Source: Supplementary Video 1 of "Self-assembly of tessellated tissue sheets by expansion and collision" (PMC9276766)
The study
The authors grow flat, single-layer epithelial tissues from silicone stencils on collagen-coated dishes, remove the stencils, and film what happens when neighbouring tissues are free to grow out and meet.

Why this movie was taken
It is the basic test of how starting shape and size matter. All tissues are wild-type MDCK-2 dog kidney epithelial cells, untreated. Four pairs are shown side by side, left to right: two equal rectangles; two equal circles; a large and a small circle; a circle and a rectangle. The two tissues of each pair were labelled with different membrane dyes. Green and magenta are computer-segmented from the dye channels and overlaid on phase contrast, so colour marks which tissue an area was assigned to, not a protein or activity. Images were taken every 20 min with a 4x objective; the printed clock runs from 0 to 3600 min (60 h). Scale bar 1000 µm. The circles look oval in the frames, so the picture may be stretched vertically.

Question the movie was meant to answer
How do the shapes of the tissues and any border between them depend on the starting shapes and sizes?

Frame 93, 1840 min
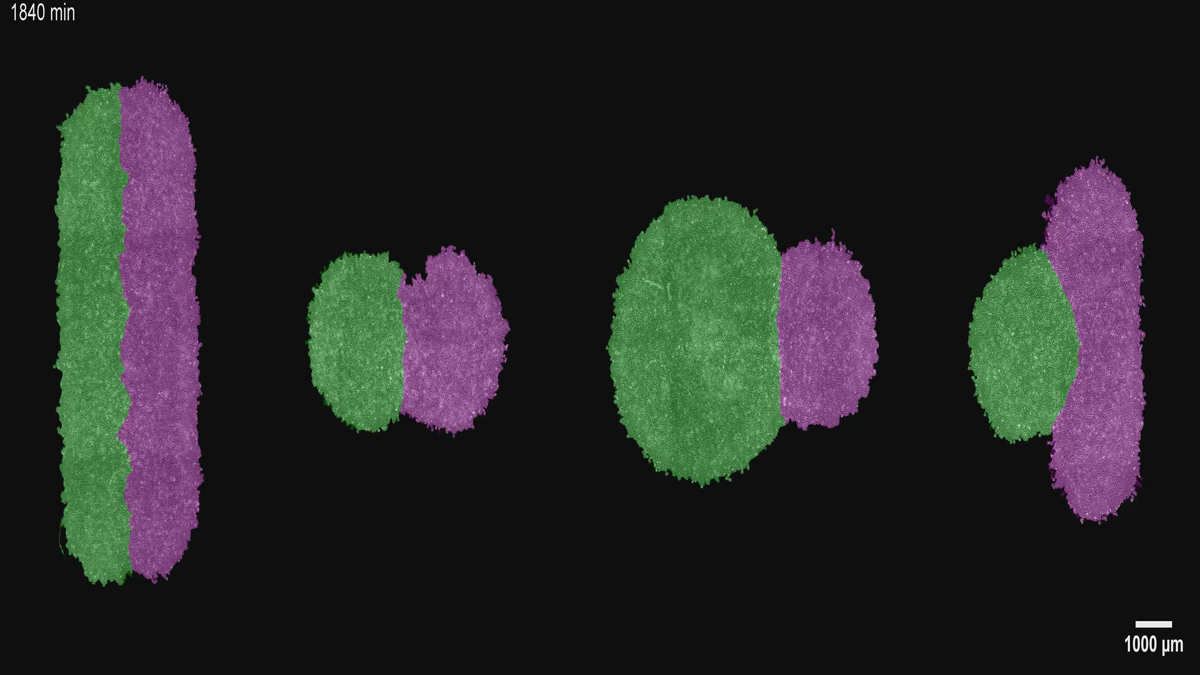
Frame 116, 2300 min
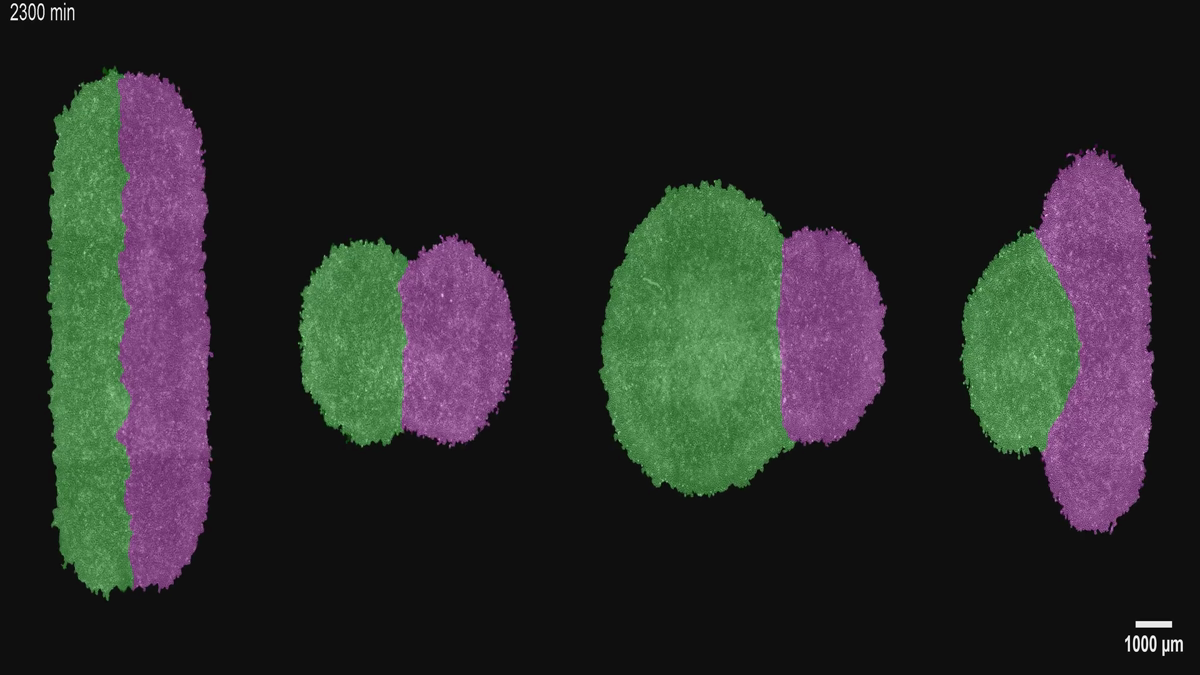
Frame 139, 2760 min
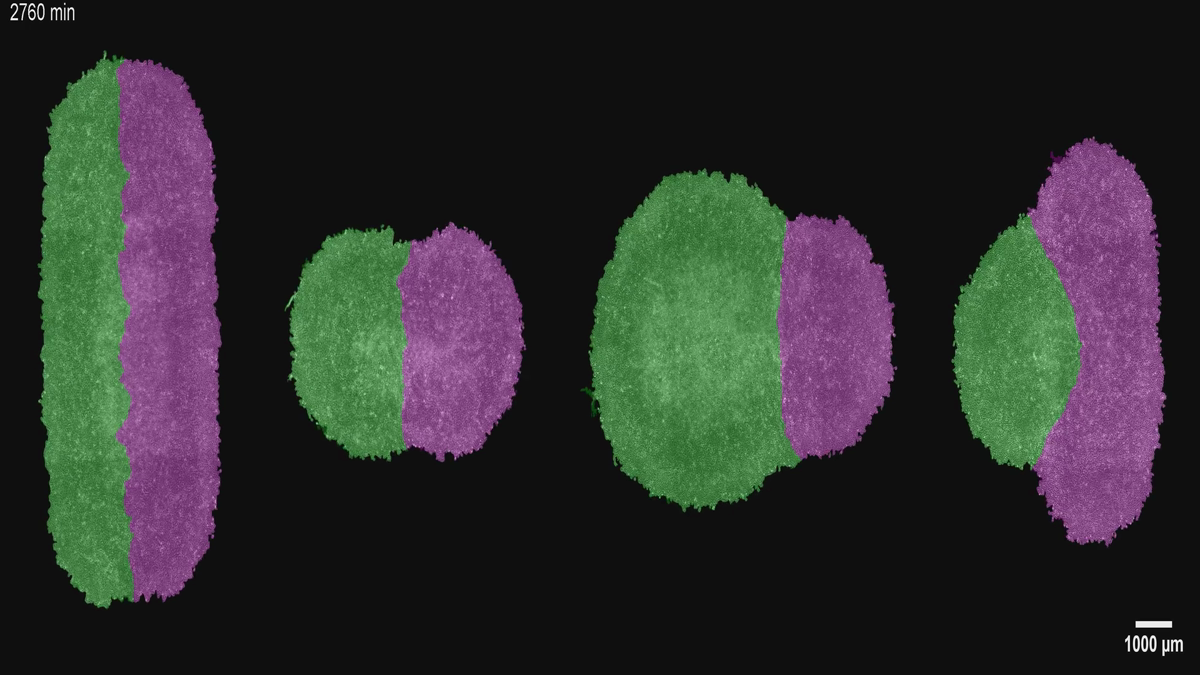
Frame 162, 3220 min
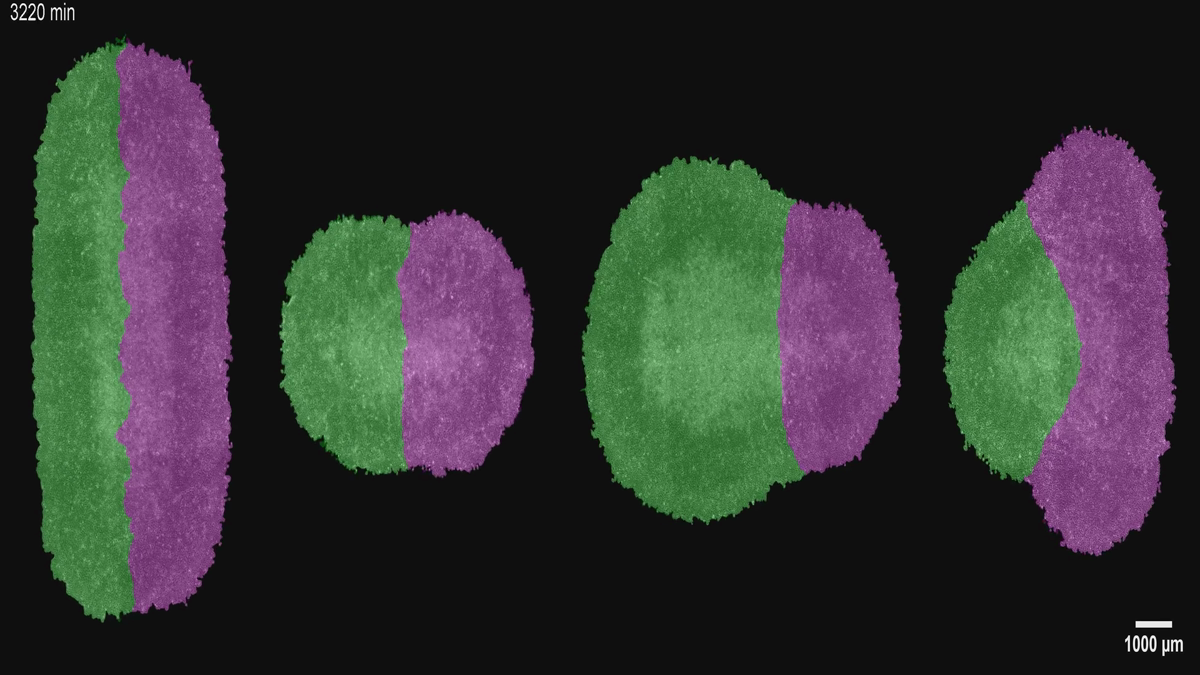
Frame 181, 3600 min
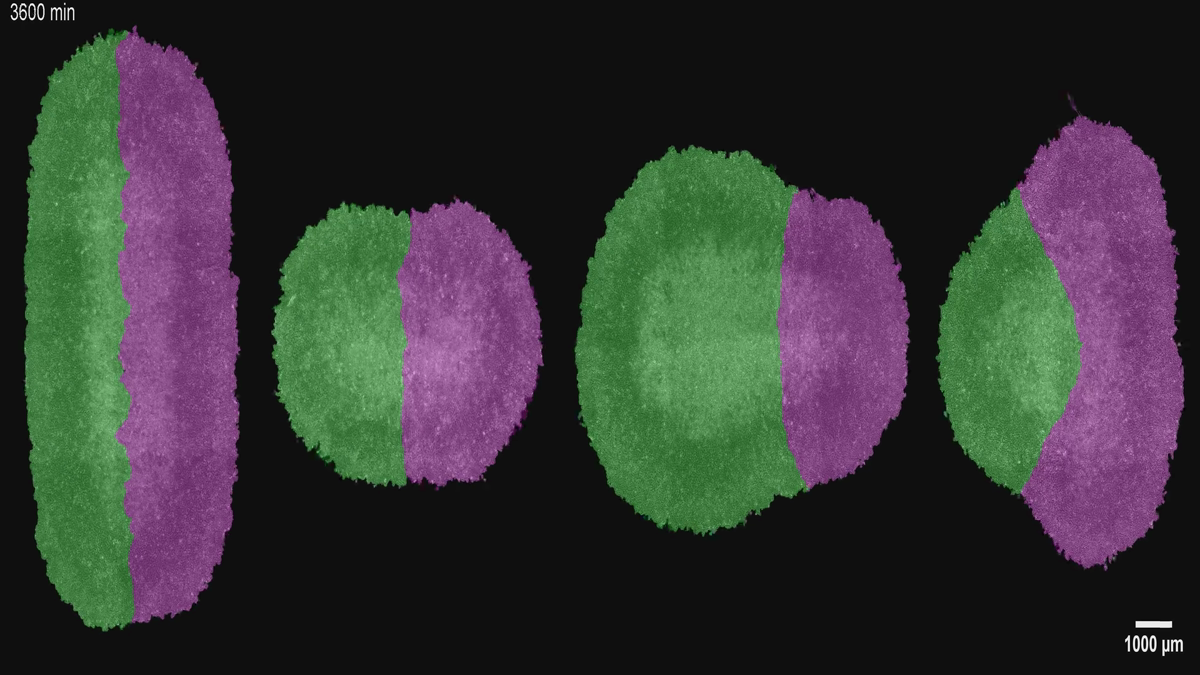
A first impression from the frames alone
Joined tissues develop one bright interior across the seam. The bright zone straddles the border instead of forming a separate centre in each tissue, and in the circle beside the rectangle it lies off-centre toward the seam. This suggests that cells at a closed border behave as interior cells of one merged colony. Crowding is the likely cause, because free edges are far away and division continues. Density was not measured, and cell height or optics could look similar.

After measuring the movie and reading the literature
Joined cell sheets share one bright centre
In all four filmed pairs of cell sheets, the late bright zone runs unbroken across the seam and follows distance to the pair's outer edge, as expected from the single crowded core the authors already plotted for joined rectangles.

First, what could not be tested: no isolated tissue was filmed to 60 h in the movies opened, and density and height cannot be measured in this film. The observation can be judged; its cause in circles cannot.

When two sheets of kidney epithelial cells grow together, does each keep its own centre, or do they gain one? The first reader saw late bright zones lying across the seams. The pixels agree. At 58-60 h, tissue near the seam is brighter than tissue near the free rim in 8 of 8 tissues and about equally bright on both sides. There is no dip at the seam in 4 of 4 pairs.

I compared two rules. If each tissue kept its own core, brightness should rise with distance from its whole edge, seam included. If the pair acted as one sheet, it should rise with distance from the pair's outer edge. After removing fixed shading, the one-sheet rule gives rank correlations of 0.63-0.87 in 8 of 8 tissues; the separate rule gives -0.66 to 0.33. Time since coverage is an alternative, because edges advance evenly. Merged distance survives correction for it in 7 of 8 tissues and fails in the large circle.

Two results limit the claim. The large circle starts its own core at about 33 h and at 45-47 h holds 94% of that pair's brightest pixels; its neighbour joins later. And in the equal pairs the brightest part of each tissue lies within 169 um of its original centre. Two old cores that broadened until they touched would look similar, although the missing dip speaks against this.

The likely cause is crowding away from free space. For rectangles the paper shows it: density kymographs have one core straddling the boundary, reaching the top contour near 41-44 h, about when brightness begins to rise in the rectangles here. The text says fused tissues come to behave as one larger tissue. In circles and mixed shapes the link to density is inferred, and brightness is no direct scale: sheets were as bright at 6 h, then dimmed.

Repetition is thin: Video 2 shows a weak rise, and Video 4 looks like the same tissues.

The nearest other paper describes dense cores in large isolated circles and a density minimum in small ones. The main idea is therefore already in print for rectangles. What remains is one example each of the other shapes, and an untested question: does joining erase the memory of small starting size?

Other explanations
1. Two cores, one on each original footprint, that broadened and touched: about 13%. For: bright parts lie within 169 um of the original centres in 4 of 4 equal-pair tissues, and the large circle begins its own core first. Against: no dip in the former gap. Because edges advance evenly, a merged core would also cover the old footprints, so position alone does not decide. 2. Time since a spot was covered (old substrate or old tissue): about 8% as the main cause. For: rank correlation 0.42-0.82, and it beats merged distance in 1 of 8 tissues. Against: partial correlation -0.25 to 0.09 in the other 7. 3. Tile shading or display scaling: about 2%. For: bands are visible. Against: the pattern survives division by an earlier frame, and core and rim share a frame. 4. Cell height, doming or phase optics without density: about 2% as a complete alternative, since density does rise there in rectangles, but untested in circles and possibly how crowding becomes bright. 5. Dye brightness: unlikely; colour is segmentation overlaid on phase (Methods).

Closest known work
PMC9276766 (source, opened; read to about character 48,000 plus Methods passages): same cells and method, density core across the seam in rectangles and fused tissue acting as one. Left over: circles and mixed shapes, and the brightness itself. PMC7498264 (eLife 2020, same group, opened, passages read): isolated 1.7 and 3.4 mm circles; large ones develop a dense quiet core, small ones a central density minimum for more than 20 h, with G1 rising only at about 40 h. Explains the early core of the large circle; has no collisions. PMC7174381 (colony model with contact inhibition): seen in search only, not opened.

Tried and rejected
Cell counting in Video 3 as a density proxy: counts rose from about 2,400 to about 3,000 per mm2 by frames 139-160, with the seam similar to either side, but fell by frame 181 as spots merged, so late values are not trusted and brightness against density is unresolved there; brightness there also includes dye. A first version crashed. The Video 2 seam position came back identical in every frame and is not used. Video 4 rejected as an independent repeat (texture correlation 0.24-0.44 at a fixed shift, outline overlap 97-99%). Raw-brightness correlations are weaker (0.52-0.61 with merged distance at 58-60 h) than shading-corrected ones. At 45-47 h the circle-rectangle pair did not yet follow the merged edge well (0.21).

